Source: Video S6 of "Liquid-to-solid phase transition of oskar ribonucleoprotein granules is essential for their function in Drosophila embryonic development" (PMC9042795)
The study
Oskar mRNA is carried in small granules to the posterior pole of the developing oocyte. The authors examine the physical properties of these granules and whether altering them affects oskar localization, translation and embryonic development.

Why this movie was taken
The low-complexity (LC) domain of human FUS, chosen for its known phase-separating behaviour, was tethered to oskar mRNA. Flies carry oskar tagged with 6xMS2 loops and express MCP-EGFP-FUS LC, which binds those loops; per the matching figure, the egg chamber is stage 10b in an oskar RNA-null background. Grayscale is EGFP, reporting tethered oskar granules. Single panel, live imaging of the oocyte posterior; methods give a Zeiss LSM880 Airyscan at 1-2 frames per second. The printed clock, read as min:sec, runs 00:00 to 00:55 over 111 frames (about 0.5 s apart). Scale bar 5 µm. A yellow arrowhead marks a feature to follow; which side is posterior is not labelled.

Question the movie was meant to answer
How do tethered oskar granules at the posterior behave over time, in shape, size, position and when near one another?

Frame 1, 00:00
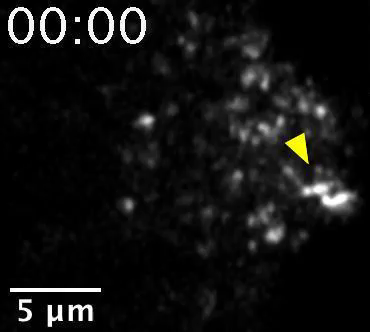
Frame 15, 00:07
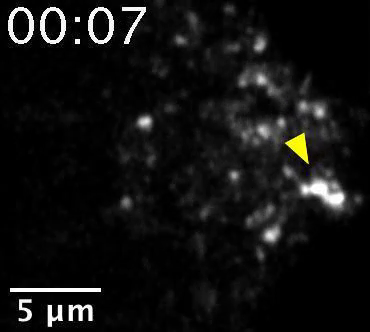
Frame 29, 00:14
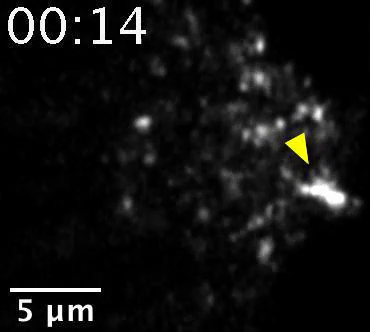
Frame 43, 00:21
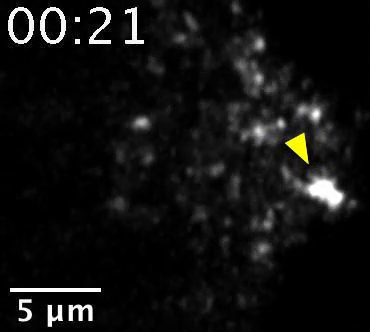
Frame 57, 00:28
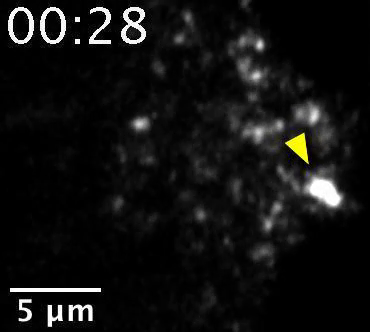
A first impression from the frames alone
Two assemblies link intermittently before a lasting join. Frames show a dim gap at 00:00, a bridge by 00:03-00:04, dimming of that bridge around 00:07-00:12, and a lasting join from about 00:13 followed by compaction. Simple drop coalescence, once a neck forms, should widen that neck steadily. A neck that flickers for about 10 s suggests either reversible sticky contact, a barrier at the surfaces (an RNA or protein shell), or lobes rocking through focus. The first two would be informative about how granule surfaces resist or permit merging. The cause is inference.

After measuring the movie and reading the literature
Link between two RNA clusters flickers before merging
In one fly oocyte, the link between two bright clusters of engineered oskar RNA granules brightens, partly dims and then stays, but other granule pairs, including a normal pair that never fuses, flicker as much, so this says little about how granules fuse.

First, what limits the claim. No z-stack, unsaturated raw data or mixing test is available, so the cause is untested. One event was seen. And the control test went against reading it as fusion mechanics: the same kind of flicker appears in 4 of 10 other neighbouring pairs in this movie, in one FUS LC pair in Video S4, and in a pole pair in Video S1 whose normal granules do not fuse.

oskar granules normally touch without fusing. Tethering the FUS low-complexity domain to the RNA makes them more liquid-like, and Video S6 is the authors' example of fusion at the posterior of a stage 10b oocyte. The first reader saw the link between two bright assemblies appear, weaken and return.

In raw pixels that is there. The brightest path between the lobes averages 195 grey levels at the start, 242 at 3.5-7 s and 215 at 7.5-10.5 s; it swings through 248 and 200, and is clipped from 13.5 s. A neighbouring bead varies by only 7.5 levels. But the link follows slow brightness of the rest of the field (r = 0.60), and removing that trend leaves 8 of the 27 levels (p = 0.12). This may over-correct, since the field fell 4% and the neck 11%, and the lobes did not both dim. The link almost never falls back to the original gap, and Figure 7B still shows a waist at 00:16. I therefore call the observation partly confirmed.

A steadily widening neck is expected of two simple drops, and these are not simple drops. The lower lobe splits at frame 4 and a bead hangs on the upper. As the link forms, the upper lobe's bright area doubles while the lower lobe's left end fades. That could be a sub-part changing partner or a tip leaving focus. The assembly brightens strongly in this plane.

My best account for this event is ordinary contact flicker in a compound cluster that rearranges or tilts before compacting (about 60%). Focus or shared brightness alone is about 28%. A sticky contact or surface barrier is about 8%, because pairs that never fuse flicker too.

The paper reports the fusion; its printed frames skip 2-13 s. Its Figures 1B and S1A show non-fusing contacts. The nearest outside work, FUS LC drops with fusion-resistant interfaces, is in vitro. What remains new is one partly dimming link, useful as a caution. Figure 7B's scale bar also disagrees with the movie about 2.5-fold.

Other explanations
1. Focus or shared brightness change alone, no change in the contact: about 28%. For: saddle follows the field (r = 0.60) and the dip loses significance after regression (p = 0.12); frame-to-frame neck changes go with lobe B (r = 0.68, p = 0.02) and a distant granule (r = 0.77, p = 0.005), uncorrected, n = 11. Against: from bridge to dim, the upper lobe's far-side signal rises (46.2 to 50.1 thousand, p = 0.004) and the lower's is flat (61.9 to 60.2, p = 0.28), whereas common dimming should lower both; the bead does not follow (differences r = -0.25).

2. Sticky contact or RNA/protein surface barrier: about 8%. For: the link weakens in raw data, then widens; FUS LC drops can resist coalescence in vitro (PMC8811844). Against: the same flicker occurs in pairs that never fuse; no surface or mixing measurement; the lobes are not simple drops.

3. Pixel noise, compression or clipping alone: about 4%. Against: the 27-level block change exceeds the bead's 7.5; no splice or repeat. Clipping does shape the plateau.

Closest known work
Nearest: PMC9042795 (source, opened): the same event as fusion, and non-fusing contacts of normal granules. What is left as new: only the partial dimming of one link before the join, which non-fusing pairs also show.

PMC8811844 (opened, passages): FUS LC drops in vitro with arrested coalescence tied to interface structure; cold-trapped, no oskar RNA, not a flickering link in cells.
PMC11788481 (opened, passages): simulations where slow sticker exchange arrests fusion; theory only.
PMC8514506 (opened, passages): shear relaxation governs fusion speed of pure drops; no link weakening found in what I read.
PMC11567897 (opened, passages): RNA-RNA contacts in oskar granules; no fusion dynamics found in what I read.
PMC2585615 (abstract only): oskar particle motion.

Six searches found no in vivo report of a weakening fusion bridge; they cover only open titles and abstracts.

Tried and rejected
- Specificity of the flicker: failed (4 of 10 other pairs, plus S4 and S1 pairs, equal or larger).
- Dip after field-brightness regression: not significant (p = 0.12).
- My earlier statement that whole-field brightness shows no relation to the neck: withdrawn; levels correlate, frame-to-frame differences do not.
- Neck/lobe ratio: lobes clipped.
- Lobe separation after about frame 28: peaks lost in the white plateau.
- Fixed-line neck width after about frame 83: the body moves off the line.
- Focus correlations: mixed signs, uncorrected, small n; some levels negative (far A r = -0.48, frames 6-27).
- S1 pair 1: mostly unresolved.
- Drift, bleaching, splices: too small.

